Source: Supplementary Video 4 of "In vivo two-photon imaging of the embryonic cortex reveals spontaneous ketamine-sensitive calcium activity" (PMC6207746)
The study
The authors image calcium and cell motility in the cortex of living E14-15 mouse embryos still connected to the anaesthetised mother by the umbilical cord, and test the effect of anaesthetics, including ketamine, an NMDA receptor blocker.

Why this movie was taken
It is the vehicle control for ketamine injection into the brain ventricle. An E15 embryo, with the mother under isoflurane, received 1 µl of 0.9% saline. Cells were loaded by ventricular injection with the calcium dye Fluo-4AM (shown in grey, brighter when calcium rises). Single panel, one focal plane. The methods give about 1.2 frames per second; playback is 50 fps. Many file frames are repeats, and the methods say frames with strong motion were removed, so exact timing is uncertain. The legend gives a field of 512×512 µm, which equals the pixel size and may be approximate. No clock or scale bar is known. Heartbeat and other embryo movements can shift the tissue. The mouse strain is not stated for this movie.

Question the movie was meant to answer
What does the calcium signal in the labelled cells do after vehicle injection?

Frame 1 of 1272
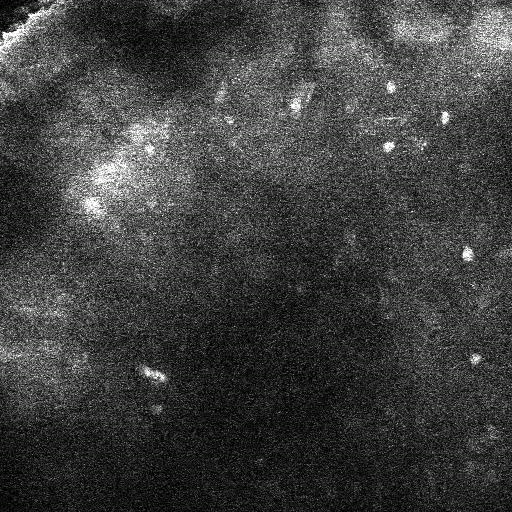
This is the cortex of a living E15 mouse, still supplied by the placenta, at a stage when radial glia near the ventricle divide and newborn neurons migrate outward into the cortical plate. In the same kind of preparation, Fluo-4AM injected into the ventricle was taken up mainly by Tuj1-positive neurons of the forming cortical plate, above the Sox2-positive progenitors (PMC4701926), so the loaded cells are probably young neurons, though nothing in this movie marks their type. Migrating neurons carry functional NMDA receptors, and their calcium fluctuations help control movement (PMC4311642). Ketamine would block the NMDA route. Saline asks whether injection alone, through pressure, dilution or handling, disturbs calcium, against a background of maternal isoflurane that may already dampen activity.

Cells take up Fluo-4AM and their esterases trap it. Here only a few scattered compact bodies, about soma-sized if the stated field is right, stand well above the dim tissue, along with one elongated body that could be a stretched cell or two touching ones. A broad hazy patch with brighter cores probably reflects a cluster of loaded cells partly out of focus. The bright rim at one corner is probably a tissue surface.

Fluo-4 is not ratiometric, so a single frame cannot separate high calcium from heavy loading or a damaged, calcium-flooded cell. Whether the saline has already arrived is also unknown; changes over time must decide.

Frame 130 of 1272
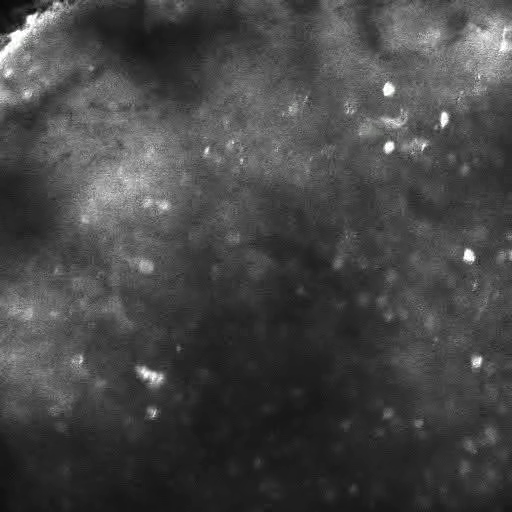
Individual cells are probably raising and clearing calcium on their own schedules, so the tissue remains active under isoflurane. In the hazy patch, the bright cores of the first frame fade. A branched structure then flares within the patch and dims, and a small group at the patch's edge brightens next; this too is dim by now. A rounded body just below comes up late and is still bright. A nearby pair of somata holds its place through the later flares, which argues against a focus shift as the whole cause. Part of the patch's brightness was therefore probably activity, not just defocused loading.

The patch is not alone. At the lower edge of the tissue a tapered cell at the field border lights up, then an elongated body beside a small ring-like soma, then a group higher in the same cluster. A few somata between the patch and the bright soma group also flare and clear.

Store release or calcium entry could each produce such rises, and a branched shape could be one cell's processes or several neighbours. The brightest compact cells stay bright, suggesting heavy loading or sustained high calcium, perhaps from damage. The many faint somata are mostly revealed by lower noise. No field-wide synchronous response or silencing appears, though the saline's timing is unknown.

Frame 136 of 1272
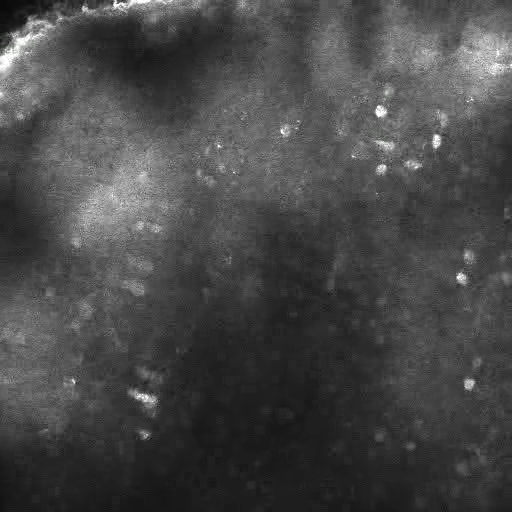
The embryo's cortex moves as a block relative to the objective, and no cell has visibly migrated or divided. The scattered bright somata, the elongated body and the pair beside the hazy patch all shift by the same step, about 25 µm if the stated field is right, and keep their spacing. Neurons crawling independently could not do this in so few frames. The faint twin beside many cells is the old position blended into the new image, not a daughter cell. The same blending over time means that calcium rises and falls will look slower here than they were in the cells. More of the bright rim comes into view along one edge, which supports my reading of it as a tissue surface.

An embryo movement, or pressure and handling around the saline injection, could each cause this; the frames cannot say which.

Some cells also change form: a curved profile becomes a compact wedge, and one neighbour sharpens, so the focal plane has probably shifted slightly too. The rounded body below the pair looks dimmer, but blending and focus could account for that. No calcium response to saline can be claimed here.

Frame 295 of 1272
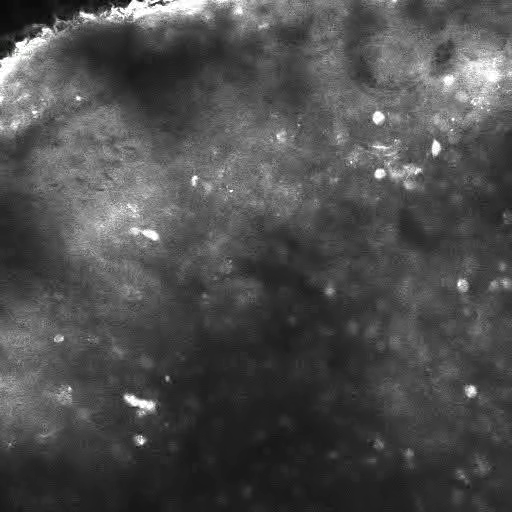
Groups of cells keep raising and clearing calcium after the tissue shift, so neither the movement nor any saline delivered by now has silenced this cortex. The displaced somata stay near their new positions, which makes the new flares easier to trust. In the hazy patch a branched profile lights up together with a tapered soma that carries a thin process toward the tissue surface, as a young radially oriented neuron would; both fade. After a quiet spell neighbouring cells flare again, the brightness reaches the patch's lower edge, and it has now largely subsided. The cluster at the lower edge of the tissue fires again between these episodes, and a few somata in the band beyond the patch fire during both of them, so timing is shared locally but not across the field. Neighbours could be coupled by gap junctions or released ATP; calcium waves evoked by laser in this kind of embryo needed ATP receptors (PMC4701926), but that does not show how spontaneous rises spread.

One of the paired somata behaves differently: it brightens, tapers and stays bright. Sustained calcium elevation is possible, though slow focal drift could contribute. Small dark slits in the patch probably mark unloaded cells or gaps.

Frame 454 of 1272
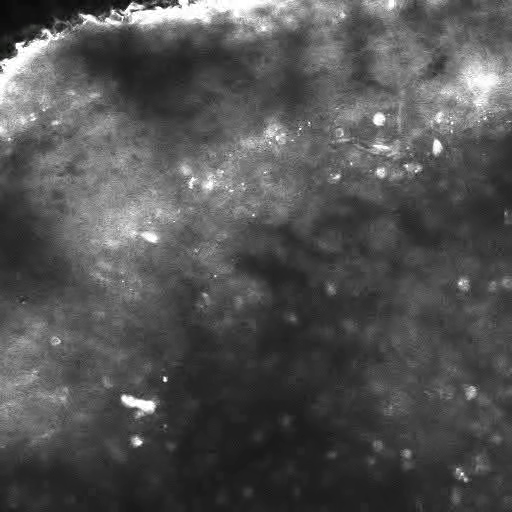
Calcium activity continues, and cells in the band between the hazy patch and the bright soma group now take turns more strongly than in their earlier brief flares. First a small group toward the tissue surface brightens, then neighbours further in, then a single rounded soma, which has faded when cells beside a persistently bright small body light up by the end. Sites change without a steady direction, so this looks like local episodes, not a travelling wave.

The cluster at the lower edge of the tissue, already active in earlier intervals, warms gradually, then several somata flare together with thin processes visible between them. Most of that rise clears, and a smaller group on the cluster's upper side brightens later. Local coupling or ATP release would fit, but so would shared input.

Of the paired somata, the smaller dims at the end while the larger stays bright. A slight tissue or focus change then, with the patch's slits blurring, could contribute. Nothing here suggests that saline has silenced the cells, if it has arrived.

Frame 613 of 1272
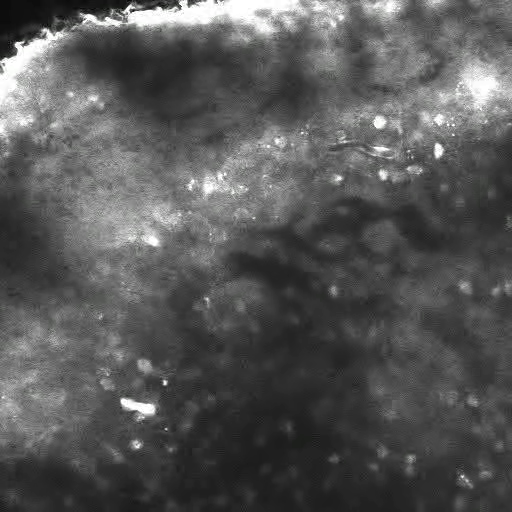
The cluster at the lower edge of the tissue fires again, so its cells have cleared calcium and recovered enough to repeat the response. Slanting streaks light up first; then a branched network of processes flares strongly, mostly fades by the next sampled time except for patches at its lower part, and is now nearly back to its hazy level. Neighbours joining through contacting processes fits gap-junction coupling or local ATP release, though one large branched cell is possible.

Other cells keep separate schedules. A small ring-like soma near this cluster stays visible, then disappears before the network peaks. As the network subsides, rounded somata beside the persistently bright elongated body emerge, one most clearly at the end. Several cells in the upper band also brighten late.

The tissue drifts only a few micrometres, but dark winding channels sharpen, so slight refocusing may help reveal some somata. These channels may be vessels that exclude dye. Beneath the local flares the whole tissue has slowly grown brighter, by over a quarter since the early frames. Resting calcium could be rising, but continued dye de-esterification or a change in focus or excitation would look the same. Local activity clearly persists, with no abrupt field-wide rise or silencing.

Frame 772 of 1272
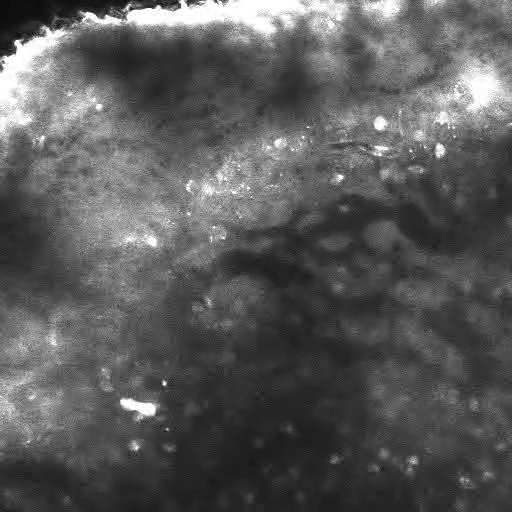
The band toward the tissue surface now has its clearest joint calcium episode, and the cells reset afterward. One or two somata rise alone first and clear, leaving the band quiet. Several rounded somata then flare together while neighbours stay dim; one of them is the rounded soma that fired alone earlier, so the same cell can act by itself or with its group. Most fade by the next sampled time, one compact soma holds on longer, and all are near baseline now. Shared timing but unequal decay suggests a common trigger, such as local ATP or gap-junction coupling, with each cell clearing calcium at its own rate through pumps and stores. Shared synaptic or other input remains possible.

As the band flares, a strip of tissue reaching up from the lower cluster also brightens, then subsides. No front visibly links the two, so coincidence is as likely as spread. The rounded somata beside the elongated body fade early.

A speckled, ring-like cell near the dark channels emerges and stays, so slight refocusing or dye trapped in organelles fits better than a transient. The slow brightening of the tissue goes on, but there is still no abrupt field-wide rise or silencing.

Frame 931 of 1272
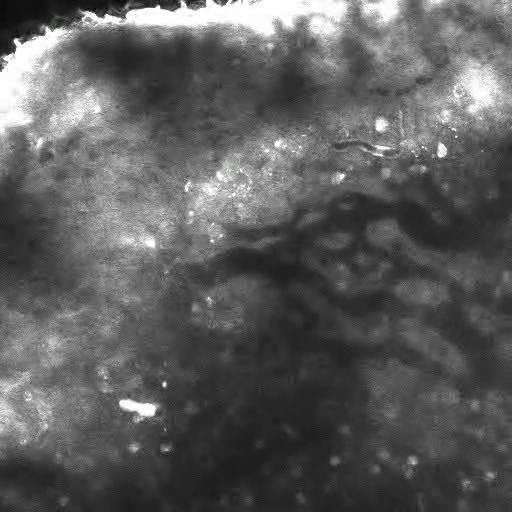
The lower-edge cluster fires once more in its branched pattern, so its cells can refill their stores or restore their calcium gradients and respond repeatedly. A separate star-shaped profile whose thin processes light up, probably one cell, comes on first and fades first. The network at the field edge rises next, and a soma group on its inner side follows; these stay bright longer, then largely subside. This inward order fits neighbour-to-neighbour recruitment by ATP or gap junctions within the cluster.

Cells beside the elongated body and part of the upper band brighten next. Rounded, ring-like somata then stand out, one above that body, where a soma also fired earlier, and another nearer the dark channels, and both are gone by the next sampled time. No continuous front joins these sites to the cluster, so independent firing remains plausible.

The channels sharpen into a branching network around tissue islands, which suits vessels, although no passing blood cells can be made out and gaps or unloaded tissue would also look dark. Slight refocusing may explain this and the band's more speckled look. After any saline delivered so far, local activity persists without an abrupt field-wide response.

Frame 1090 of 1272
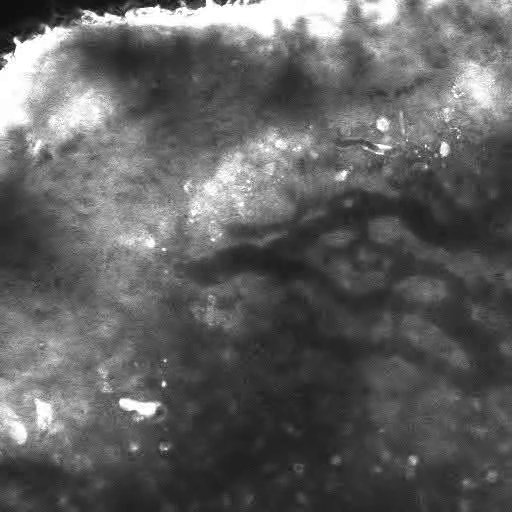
Two neighbouring cells, or compact cell groups, in the lower-edge cluster raise calcium strongly again; both places also brightened in the cluster's previous flare, so this is a repeat by the same sites. One is first a ring-like profile, stays so for several sampled times, then fills in as the larger body at the field edge lights up. Both are still bright at the end, and the larger has already stayed up longer than single somata elsewhere usually do. The fixed outline and filling fit a rise throughout a loaded cell better than one drifting into focus. Prolonged store release with calcium entry could sustain this; early calcium overload is also possible but less likely in cells that have recovered before, and only recovery would tell them apart.

Before that, rounded somata above the elongated body brighten, peak together with an oval neighbour, and largely clear by the next sampled time, so those cells still extrude or re-store calcium effectively. The upper band rises, dips and rises again, though a small tissue or focus shift coincides with the dip, when the channels blur. Activity remains local, with no abrupt field-wide response or silencing.

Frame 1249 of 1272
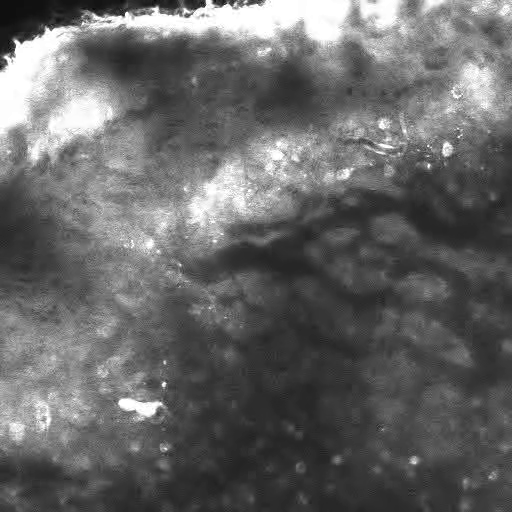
The two bodies in the lower-edge cluster recover, which argues against the irreversible calcium overload I left open. The larger dims sharply and its neighbour returns to a speckled outline in the same place; the field-edge body and the tissue beside it then fire once more, more briefly, and fade, so pumps and stores still work there.

The upper band meanwhile holds several bright rounded somata, including the one that fired alone and with its group before, then subsides. As it declines, a packed group of cells around the bright oval soma at the band's far end flares almost as one, the strongest group event so far, and is soon quiet. The oval soma and its rounded neighbour hold position, so the flare is unlikely to be refocusing.

Between the band and the lower cluster, cells now light up in order: a strip nearest the band first, then one very bright soma, then cells closer to the cluster, over about 15 frames and roughly 150 µm if the stated field is right. The somata above the elongated body and the field-edge body follow later. This local progression fits recruitment by ATP or gap junctions, though cells driven in turn by a shared input would look similar, and the far-end group shows no link to it.

Near the movie's end, local activity persists. If saline has arrived, it has not silenced these cells; subtler rate changes would need a baseline.

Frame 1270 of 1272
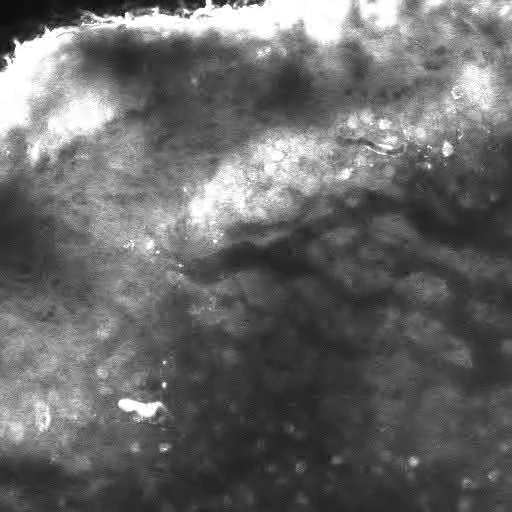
The upper band mounts one more joint calcium episode as the movie ends, so its cells can still respond together after their last decline. The broad packed part of the band brightens progressively, and a rounded soma beside the curved, thread-like profile lights up as it does. One or two of that soma's neighbours join next. Their persistently bright neighbour barely changes or moves, so the added somata are better explained by rising calcium than by refocusing. Band and somata are brightest together, then dim slightly by the end; the channels and tissue islands blur then, so that last dimming is not clearly calcium clearance.

Cells joining one after another fit ATP release or gap-junction coupling, but shared input remains possible. The lower-edge cluster stays comparatively quiet, keeping the response local. To its end the movie shows recurring local activity and no field-wide silencing; without a marked injection time or baseline, it cannot exclude a subtler effect of saline.

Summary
Cells in this living E15 cortex, probably young cortical-plate neurons given where the dye went in the same preparation (PMC4701926), take up Fluo-4 and report calcium, which rises through store release or membrane entry and falls as pumps clear it. From the first interval (frames 1–130), cells in the hazy patch, the lower-edge cluster and the upper band flare and dim on separate schedules. Around frame 136 the tissue shifts about 25 µm as a block, through embryo movement or handling, and flaring continues. The lower-edge cluster then fires again and again (peaks near 67, 199, 343, 565, 676, 814, 1063 and 1210), and the same two bodies in it flare near 815 and 1080 and recover each time. Somata in the upper band flare together near 697, a packed group at the band's far end near 1160, and the band again at 1270; one rounded band soma fires at about 415, 700 and 1138. Most group events show no front, but near 814 brightening moves inward across the cluster, and near 1160 cells between band and cluster light up in order. Gap-junction coupling or local ATP release fits, though shared input is possible. A few bodies, including the elongated one, stay bright throughout, probably from heavy loading or damage. I could not follow any cell migrating or dividing. Successive frames are blended, which stretches the rises and falls, and exact seconds are uncertain because of repeated and removed frames.

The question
The labelled cells keep producing local, recurring and mostly reversible calcium rises, with no abrupt field-wide surge and no silencing. Frames 295, 454, 613, 772, 931 and the recovery from 1090 to 1249 show this best, and the upper band is still active at 1270. If saline arrived during the recording, it did not abolish activity, and the number of local rises shows no steady decline. The movie answers the question only partly: injection time is unmarked, no baseline is identifiable, and the tissue shift, slow refocusing and a gradual brightening of the whole field, by about half, could hide or mimic changes in rate or resting calcium. One embryo cannot show that saline is without effect or that any later ketamine effect is specific.

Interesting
First, the lower-edge cluster flares at intervals often of about 110–150 file frames, with some longer gaps, and single somata stay above half-peak for about 25–30 frames, while its field-edge body stays up for about 50 near 1080. A refractory period set by store refilling could pace this. I am fairly confident of the recurrence, less of its regularity, because frames were removed. Store depletion and entry blockers with an unbroken time base would test it.

Second, near frame 1160 calcium rises pass from cell to cell over roughly 150 µm between the upper band and the lower cluster. Laser-evoked waves in this preparation depend on ATP receptors (PMC4701926), so ATP is a good candidate, but confidence is moderate for the order and low for the cause. Suramin, P2Y1 or gap-junction blockers would test it.

Third, the whole tissue brightens slowly, most in the band and near the surface, whereas the paper's pre-ketamine and ketamine recordings stay flat or dim. Resting calcium may be rising after injection, but dye accumulation, excitation or refocusing could explain it; confidence is low. Dark channels sharpen in the same period; they are perhaps vessels excluding dye, but gaps are not excluded. A ratiometric indicator with volume imaging, and a fluorescent dextran in the fetal circulation, would test these.

